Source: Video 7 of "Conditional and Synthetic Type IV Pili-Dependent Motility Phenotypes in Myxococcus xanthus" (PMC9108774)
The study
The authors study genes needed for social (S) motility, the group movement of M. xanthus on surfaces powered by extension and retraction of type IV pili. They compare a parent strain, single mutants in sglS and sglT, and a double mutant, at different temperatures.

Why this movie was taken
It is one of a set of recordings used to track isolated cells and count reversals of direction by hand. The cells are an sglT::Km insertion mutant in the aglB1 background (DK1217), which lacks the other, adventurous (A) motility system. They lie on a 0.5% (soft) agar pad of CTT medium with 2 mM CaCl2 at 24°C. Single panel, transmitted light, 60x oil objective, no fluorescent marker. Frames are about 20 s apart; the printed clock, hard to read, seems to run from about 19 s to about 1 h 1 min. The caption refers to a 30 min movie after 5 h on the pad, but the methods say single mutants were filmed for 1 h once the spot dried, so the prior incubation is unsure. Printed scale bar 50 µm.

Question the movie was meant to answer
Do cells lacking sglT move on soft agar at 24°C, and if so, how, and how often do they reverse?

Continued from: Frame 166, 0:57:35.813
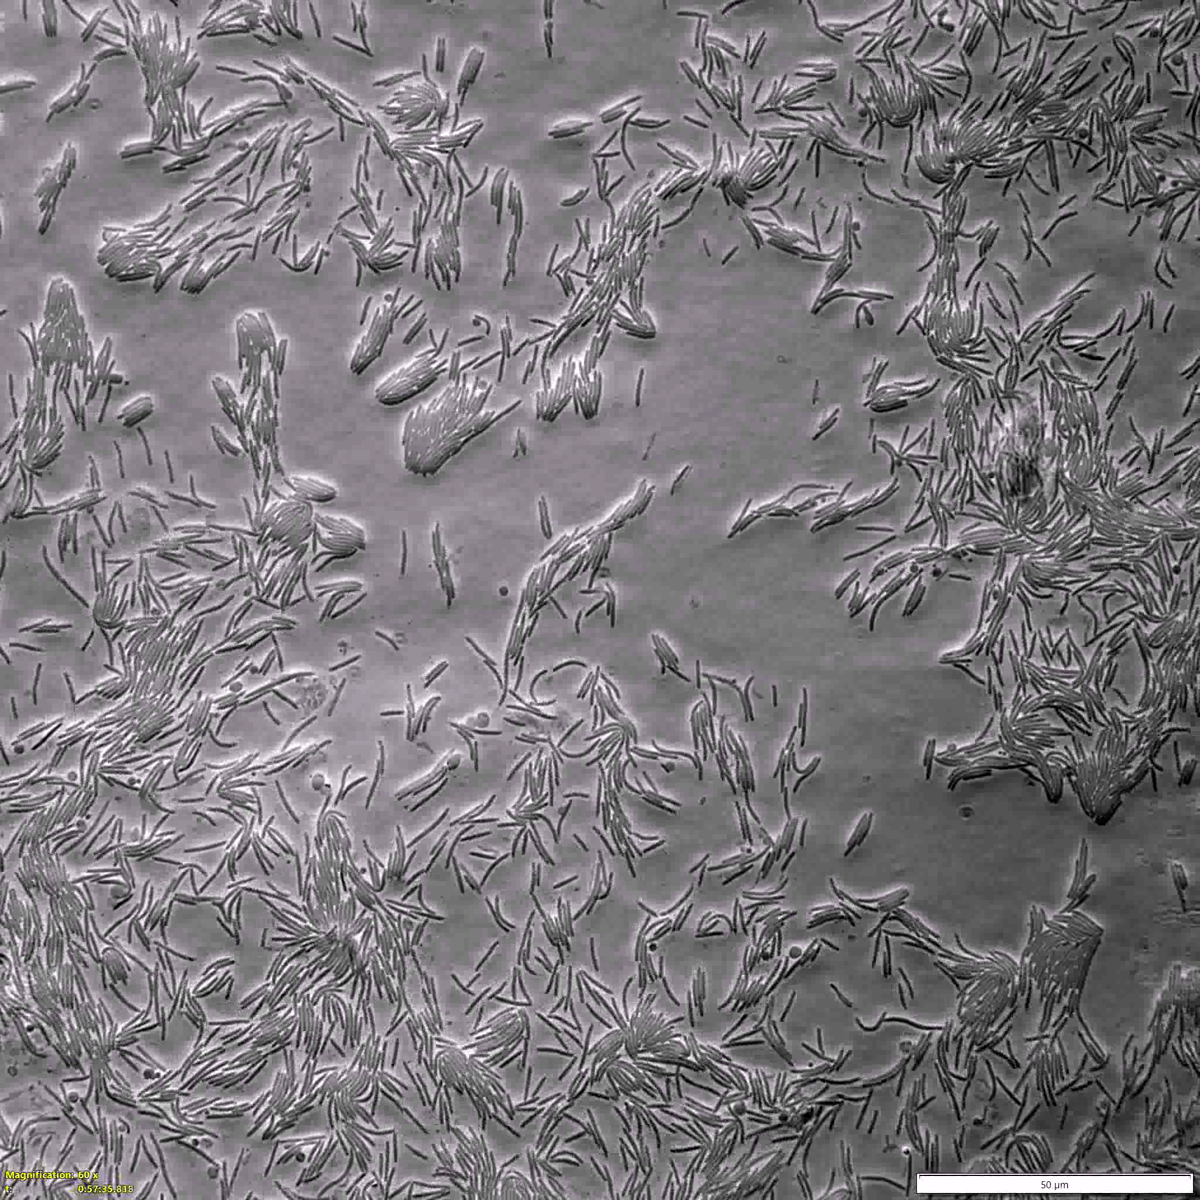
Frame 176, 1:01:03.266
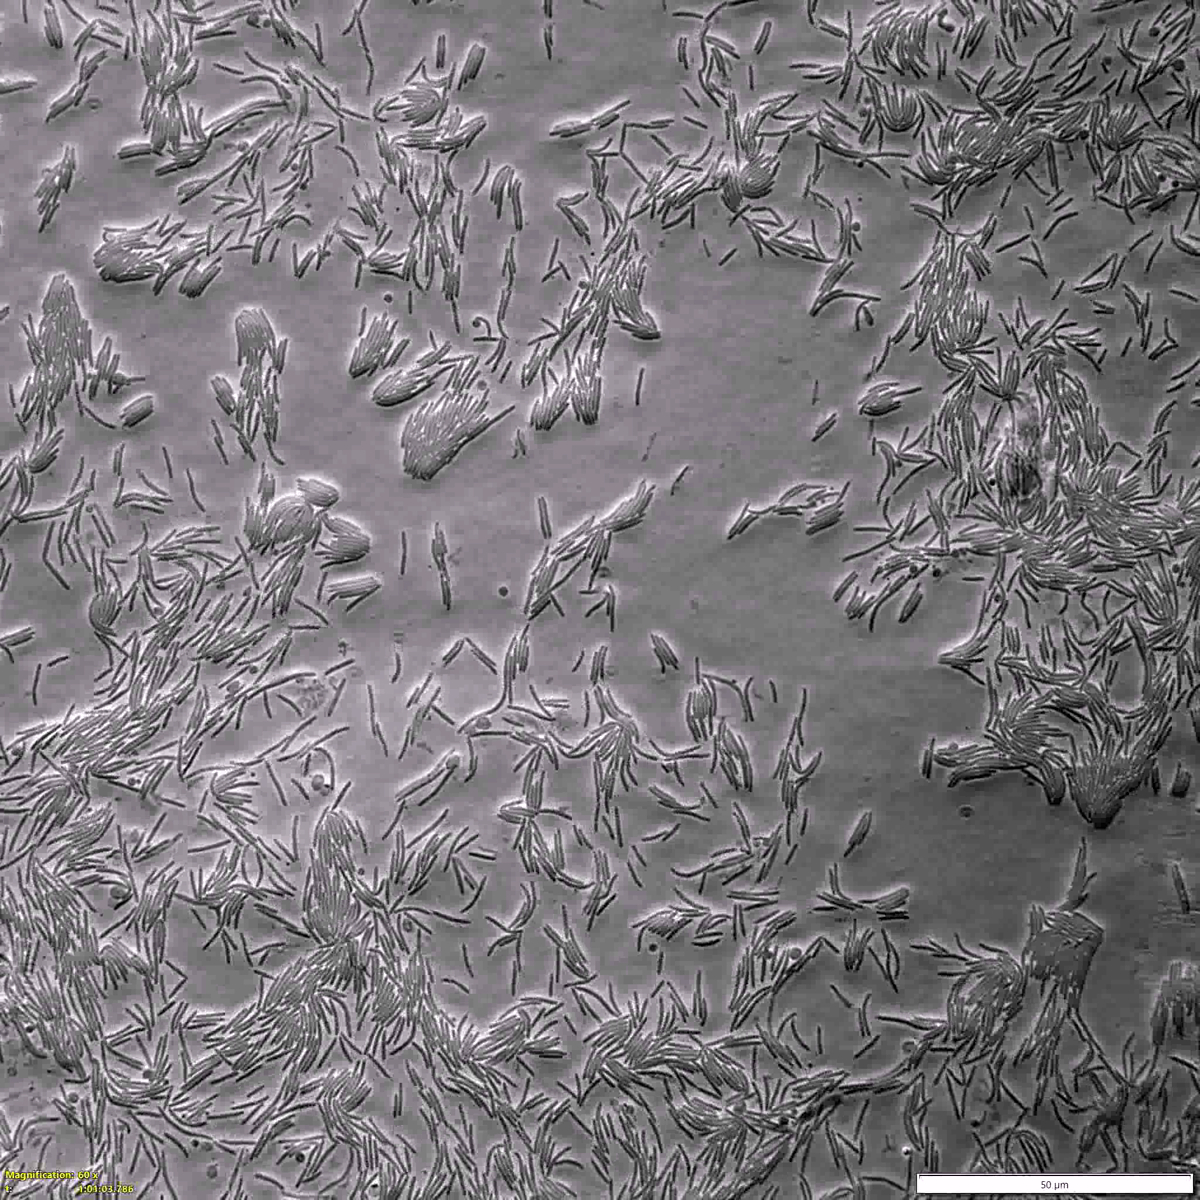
The *sglT* mutant cells are still regrouping at the end of the hour, so movement among neighbours has not run down. Over about 3.5 min, the hub's upper plume packs into a dense, tapered bundle of parallel cells, while a broad band gathers below its core. The second star loses its rays and flattens into a few short blocks of aligned cells. A file running sideways from the hub persists for most of the interval, then breaks up late.

The central island's curved stream parts near its lower end. The detached cells stay linked to the network, where others string into a long, thin file. The tall raft separates from the knot beneath it but keeps its tip in place, and the arched stream across the gap breaks. Uncoordinated pilus pulling, with some towing, remains the likeliest cause.

Well-isolated cells hardly move. A few cells beside groups still turn back along their own axis, by about 2 µm each, in the upper group and beside the hub. Disrupting *sglT* therefore does not abolish group movement or back-and-forth movement of single cells here, though whether it slows them needs the parent strain.

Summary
*M. xanthus* without A motility normally depends on type IV pili, which extend from a pole, bind a surface or exopolysaccharide on neighbours, and retract. Here, *sglT* mutant cells keep exchanging partners for the whole hour. Already by about 7 min, cells within groups have changed neighbours while most lone cells hold position. From 7 to 20 min, streams form and break up. From 20 to 35 min, cells join and leave bridges, and the hub in the lower network splays, then repacks. Between 35 and 46 min its arms turn over and small clusters are stranded at group edges. From 46 to 61 min, cells gather into radiating clusters, draw out into streams and regroup, with no sign of stopping. Throughout, single cells in gaps near groups run several micrometres and many back up along the same axis. Exchange is continuous, but spreading is slow: several raft tips gain only about 10–15 µm in an hour. Uncoordinated pilus pulling between neighbours, with reversals and some passive towing, is the likeliest cause, though pili are never visible.

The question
Cells lacking *sglT* do move on soft agar at 24°C, mainly near others: the frames at 0:20:20, 0:34:56, 0:46:32 and 1:01:03 each show a differently arranged network from 0:00:19. Cells in the emptiest surroundings shift more than 0.5 µm in only 1–2% of 20 s steps, against about a quarter of steps in the crowd, and the whole field drifts only about 2 µm. Visible contact is not essential, since some cells cross several micrometres of bare agar. When trackable cells move, they typically go about 2–3 µm/min.

Reversals do occur. Among trackable cells that moved, I find roughly one turn-back of at least 2 µm each way per 20 min of tracking (55 turns in 44 tracks); smaller reversals are missed, tracks are short, and crowded cells cannot be followed. A tug or elastic recoil could mimic some, so this is an estimate of direction changes, not of pole switching.

In companion recordings, the parent at 24°C rearranges faster than this mutant, while the *sglS sglT* double mutant hardly rearranges at all. Losing *sglT* alone thus appears to slow movement without abolishing it, but these are single fields of different density, and the parent field was too crowded to compare reversals.

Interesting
1. Raft tips creep outward in different directions and become blunt and dense: the tall and long diagonal rafts each gain about two cell lengths by 1:01:03. Opposed directions exclude uniform drift. Cells may advance collectively, or growth may push them. Moderately sure of the advance, unsure of the cause; test by blocking division or deleting *pilA*.

2. The hub stays in nearly the same place while its arms turn over. Deposited exopolysaccharide may anchor cells, or converging poles may hold each other. Persistence is fairly clear, the mechanism speculative; test by staining exopolysaccharide live and imaging an exopolysaccharide-deficient mutant.

3. A lone rod slides about 4 µm toward neighbours between 5 and 7 min, then returns almost exactly to its start within about 1.5 min. It may have reversed, or a pilus or slime tether may have released. The movement is clear, the cause open; test with labelled pili and a *frz* mutant. Clusters stranded near 46 min also stay largely still until neighbours return, so movement may need a partner within pilus reach.

